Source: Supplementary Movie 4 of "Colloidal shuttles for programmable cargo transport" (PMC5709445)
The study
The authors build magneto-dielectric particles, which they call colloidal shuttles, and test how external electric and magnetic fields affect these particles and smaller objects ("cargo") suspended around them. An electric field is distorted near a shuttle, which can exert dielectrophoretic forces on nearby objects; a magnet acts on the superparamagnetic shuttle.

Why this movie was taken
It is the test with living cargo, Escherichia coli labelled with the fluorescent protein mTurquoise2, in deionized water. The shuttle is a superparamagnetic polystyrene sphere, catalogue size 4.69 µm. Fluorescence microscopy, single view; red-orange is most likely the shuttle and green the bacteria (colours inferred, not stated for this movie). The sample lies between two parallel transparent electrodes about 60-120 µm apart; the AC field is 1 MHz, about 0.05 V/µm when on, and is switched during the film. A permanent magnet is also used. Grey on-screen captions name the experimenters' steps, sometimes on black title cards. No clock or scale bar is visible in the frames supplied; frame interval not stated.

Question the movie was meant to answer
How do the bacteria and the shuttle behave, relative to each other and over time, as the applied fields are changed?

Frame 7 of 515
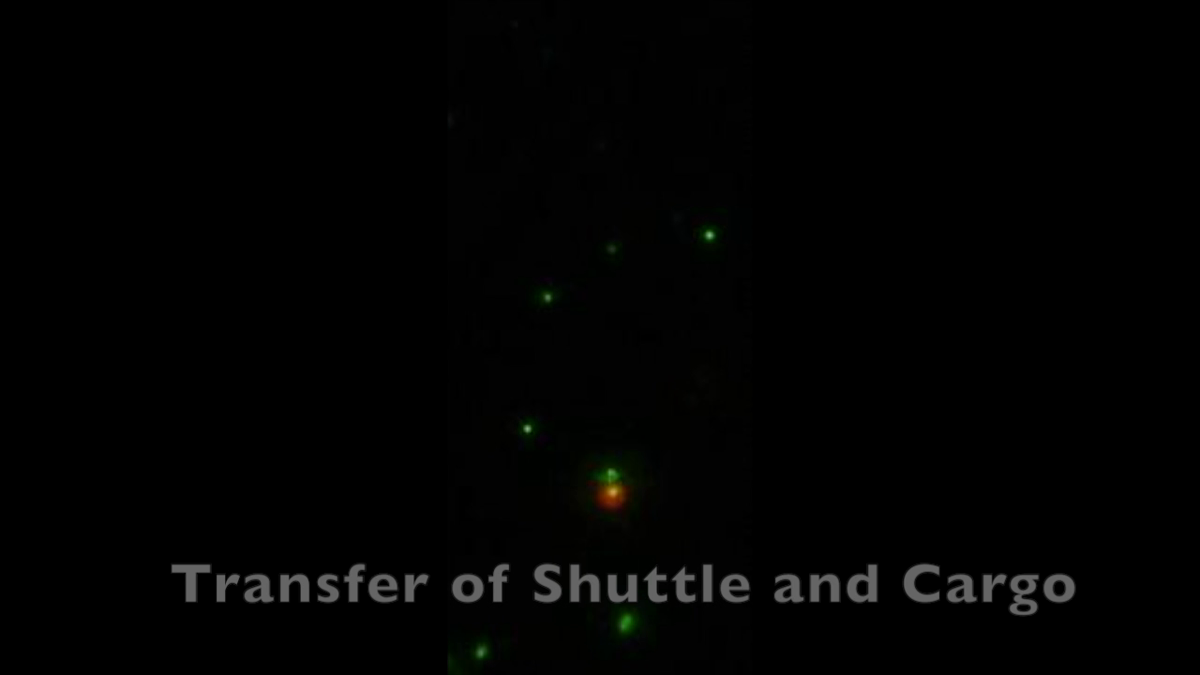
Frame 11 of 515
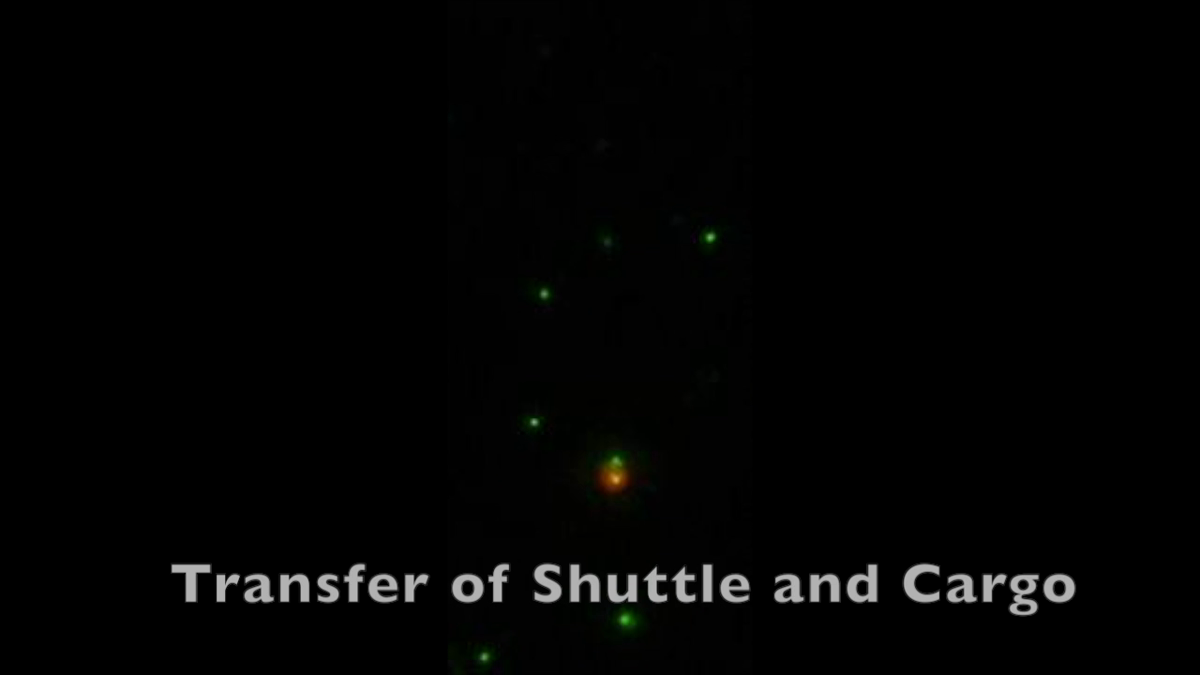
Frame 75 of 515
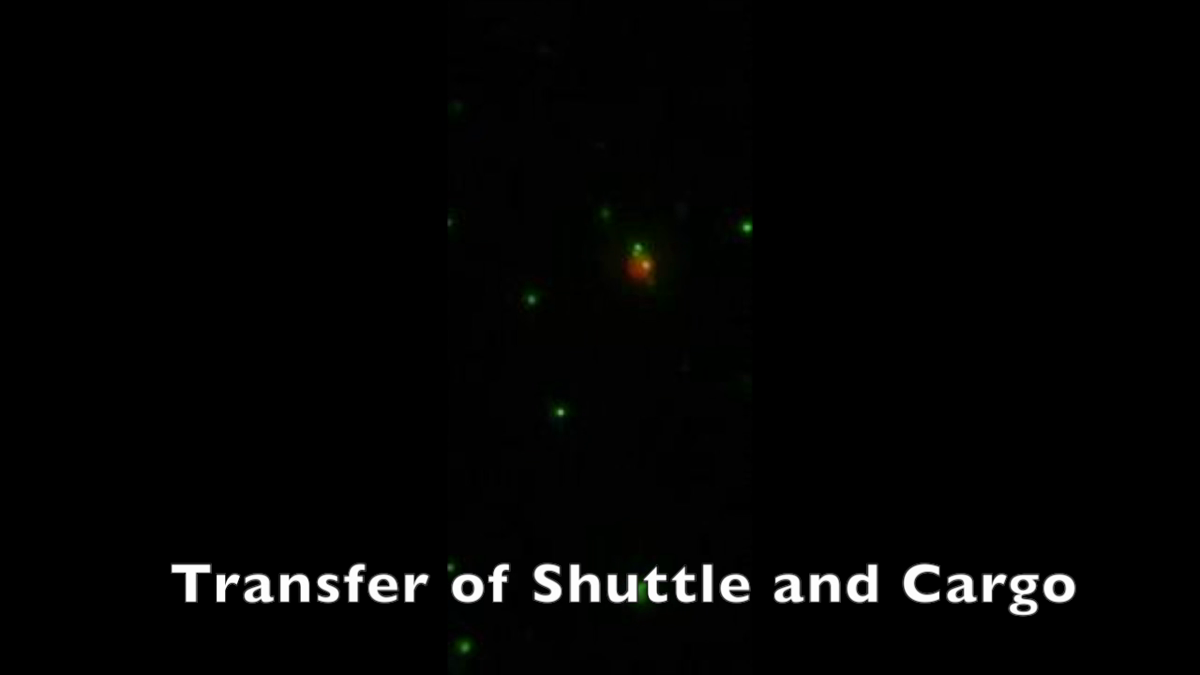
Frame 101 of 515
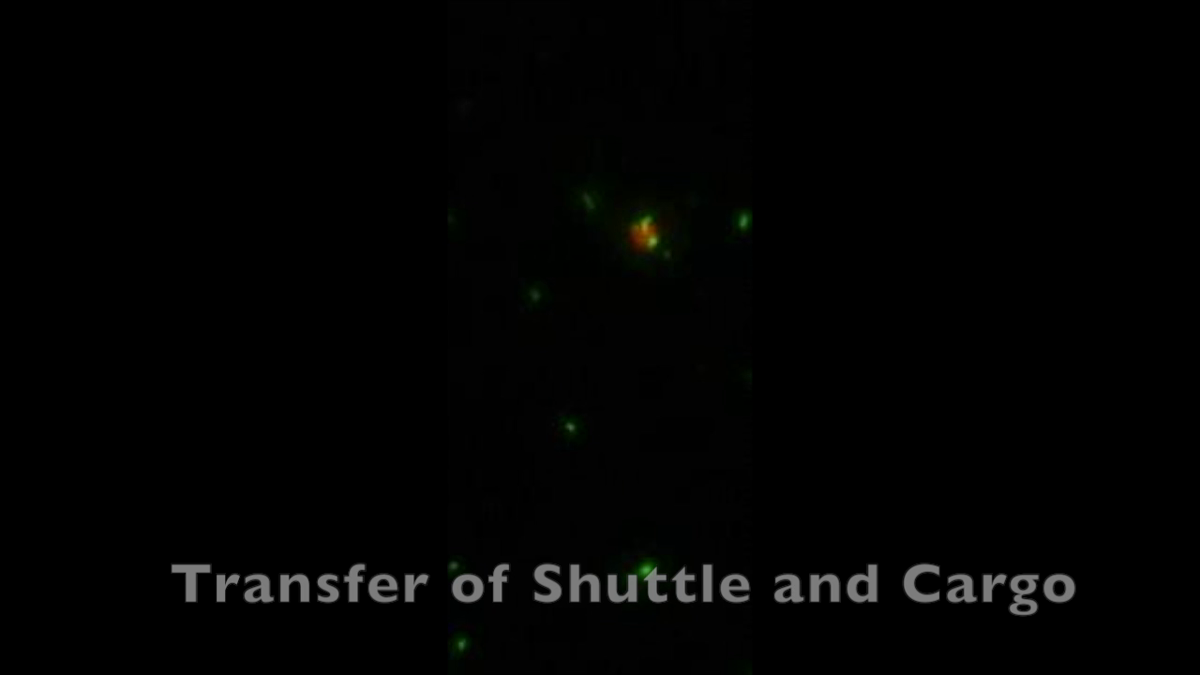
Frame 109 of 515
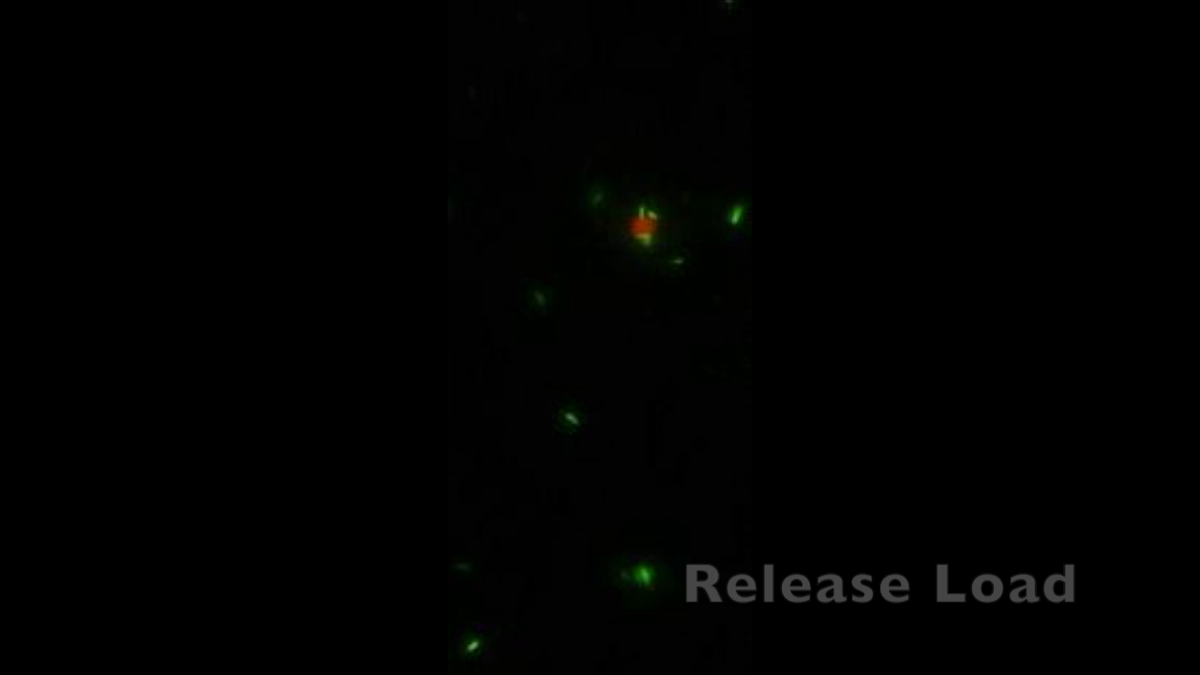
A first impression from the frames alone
Held bacteria ride on the shuttle's leading side, and did so for both directions of travel. Frames: through the first run (7-75) a cell stays at the rim facing forward while another spot sits over the face. After recapture the shuttle travels the opposite way, and the held cell lies over the face, displaced slightly toward the new leading rim (411). Established knowledge: viscous drag on cargo free to slide around a moving sphere should sweep it toward the rear, which is where the rod ends up once the hold is lost (166-187). Inference: either the trap fixes the azimuth strongly against drag, or cells are scooped up in front and keep that capture site, or motion near an electrode or a tilted local field favours the front. The notes use the leading position as evidence of a hold but do not explain why it is the front. The recapture is one cell over a short run, so chance is possible.

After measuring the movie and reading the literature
Bacteria seem to ride ahead of rolling bead
In all 29 field-on pictures measured (two runs, about three bacteria) the trapped bacteria appear displaced toward the side the magnetic bead is moving to, but the displacement is smaller when the bead is slow and may be partly or wholly a delay between the green and red exposures, so a real forward position is not established.

Whether the bacteria were physically ahead of the bead cannot be settled here: the order of the colour exposures is not stated, and my tests disagree.

What is seen: bacteria held on one magnetic bead appear in front of it. Upward, the spots' mean position lies ahead of the disc centre in 23 of 23 images (8.0 px, about 1.6 um); after reversal and recapture, in 6 of 6 (4.7 px). That is two runs, one reversal and about three cells. Since the sign reverses, fixed colour misalignment or a fixed field tilt cannot explain it.

The lead is not a stable holding position. When the bead slows, both spots slip back (front 16.7 to 12.7 px; 18 fast, 5 slow images). While fast, the front spot stands about 3.5 um from the centre of a bead of radius 2.35 um; when slow it sits at the rim. Both runs are fitted by a lead of half the displacement per image, with 1.7 px left over. A green exposure taken after the red would draw this in either direction. In Movie 7 the fluorescence view is similarly displaced along travel relative to bright field, though the estimates vary.

Evidence against a delay: the faint green of the empty bead lies within 0-2 px of the red in 7 of 7 fast upward images, where 5-6 px was expected. That matters unless this green is colour rendering. Sideways jitter gives no support, and the recapture lead varies from 1 to 9 px without following speed. I therefore put delay at about 45%.

The proposed puzzle, that drag should sweep cargo rearward, rests on a pulled bead. The paper rolled the bead with a rotating magnet and places the bacteria on its head. The top of a rolling sphere moves forward faster than the sphere, so it could push cargo to the front; I put this at about 30%. Silica, said to sit mostly in a lower ring, mostly trails in Movies 6 and 7, but a wake would do the same, and a few positions in Movie 6 led. Retention of a frontal capture site is possible, yet the recaptured spot wanders.

The paper shows the forward spots in Fig. 4a and both directions in Supp. Fig. 7 without comment. The nearest related paper opened, PMC10015886, combines magnetic rolling with dielectrophoretic cargo; the passages seen do not report cargo side. Simultaneous two-colour imaging, or stopping the magnet with the electric field on, would decide: a delay vanishes at once, whereas a displaced cell relaxes to the pole.

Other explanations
(1) Rolling carries head cargo forward, about 30%. FOR: the E. coli runs used a rotating magnet (Supp. Fig. 5), 1 Hz; no-slip rolling would be about 14.7 um/s but the bead goes about 1.2 um/s (inferred), so if it turns with the magnet its top moves forward much faster than the bead. Silica, which the paper puts mostly in a lower ring, mostly trails in Movies 6 and 7. The free-bead green result also favours a real offset. AGAINST: bead rotation is not visible; trailing silica may be a simple wake; in Movie 6 it was ahead in 3 of 3 upward and 30% of 53 leftward positions. Test not available: cargo height and bead rotation. (2) Captured at the front and staying there, about 17%. FOR: the recaptured cell came from front-right (frames 383-398); capture in the first run is not filmed. AGAINST: the spot moves between 1 and 9 px and swings sideways after capture. (3) Fixed tilt of field or optics, or fixed colour misregistration, about 3%: should keep one image direction, but the lead reverses. (4) Chance in the single-cell recapture, about 5%. The premise that drag must sweep cargo rearward holds for pulled beads, not for cargo on top of a rolling one.

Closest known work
Nearest opened: PMC5709445 (source, passages): same data; reports the head position and shows the forward spots; does not relate them to travel. PMC10015886 (opened, passages): magnetically rolled Janus particle with DEP cargo; same drives, different particle; passages seen do not report leading or trailing cargo. PMC9586970 (opened, passages): rotational flow dominates around rolling spheres near walls; no trapped cargo in passages seen. PMC5823901 and PMC13430672: search openings only. Left as new: only the measured fore-aft offset and its reversal (2 runs), whose physical reality is unproven.

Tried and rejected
Fixed channel offset or optical tilt: rejected, sign reverses. Long-exposure smear: free disc equally round moving and still, 21-22 px. Delay test with green of the free bead: against delay, not decisive. Sideways-jitter test: no support, weak. Repeat in rolling movies: mostly opposite sign. Movie 3: sphere often too near the frame edge, unclear. Fast-only regression: speed range too narrow.

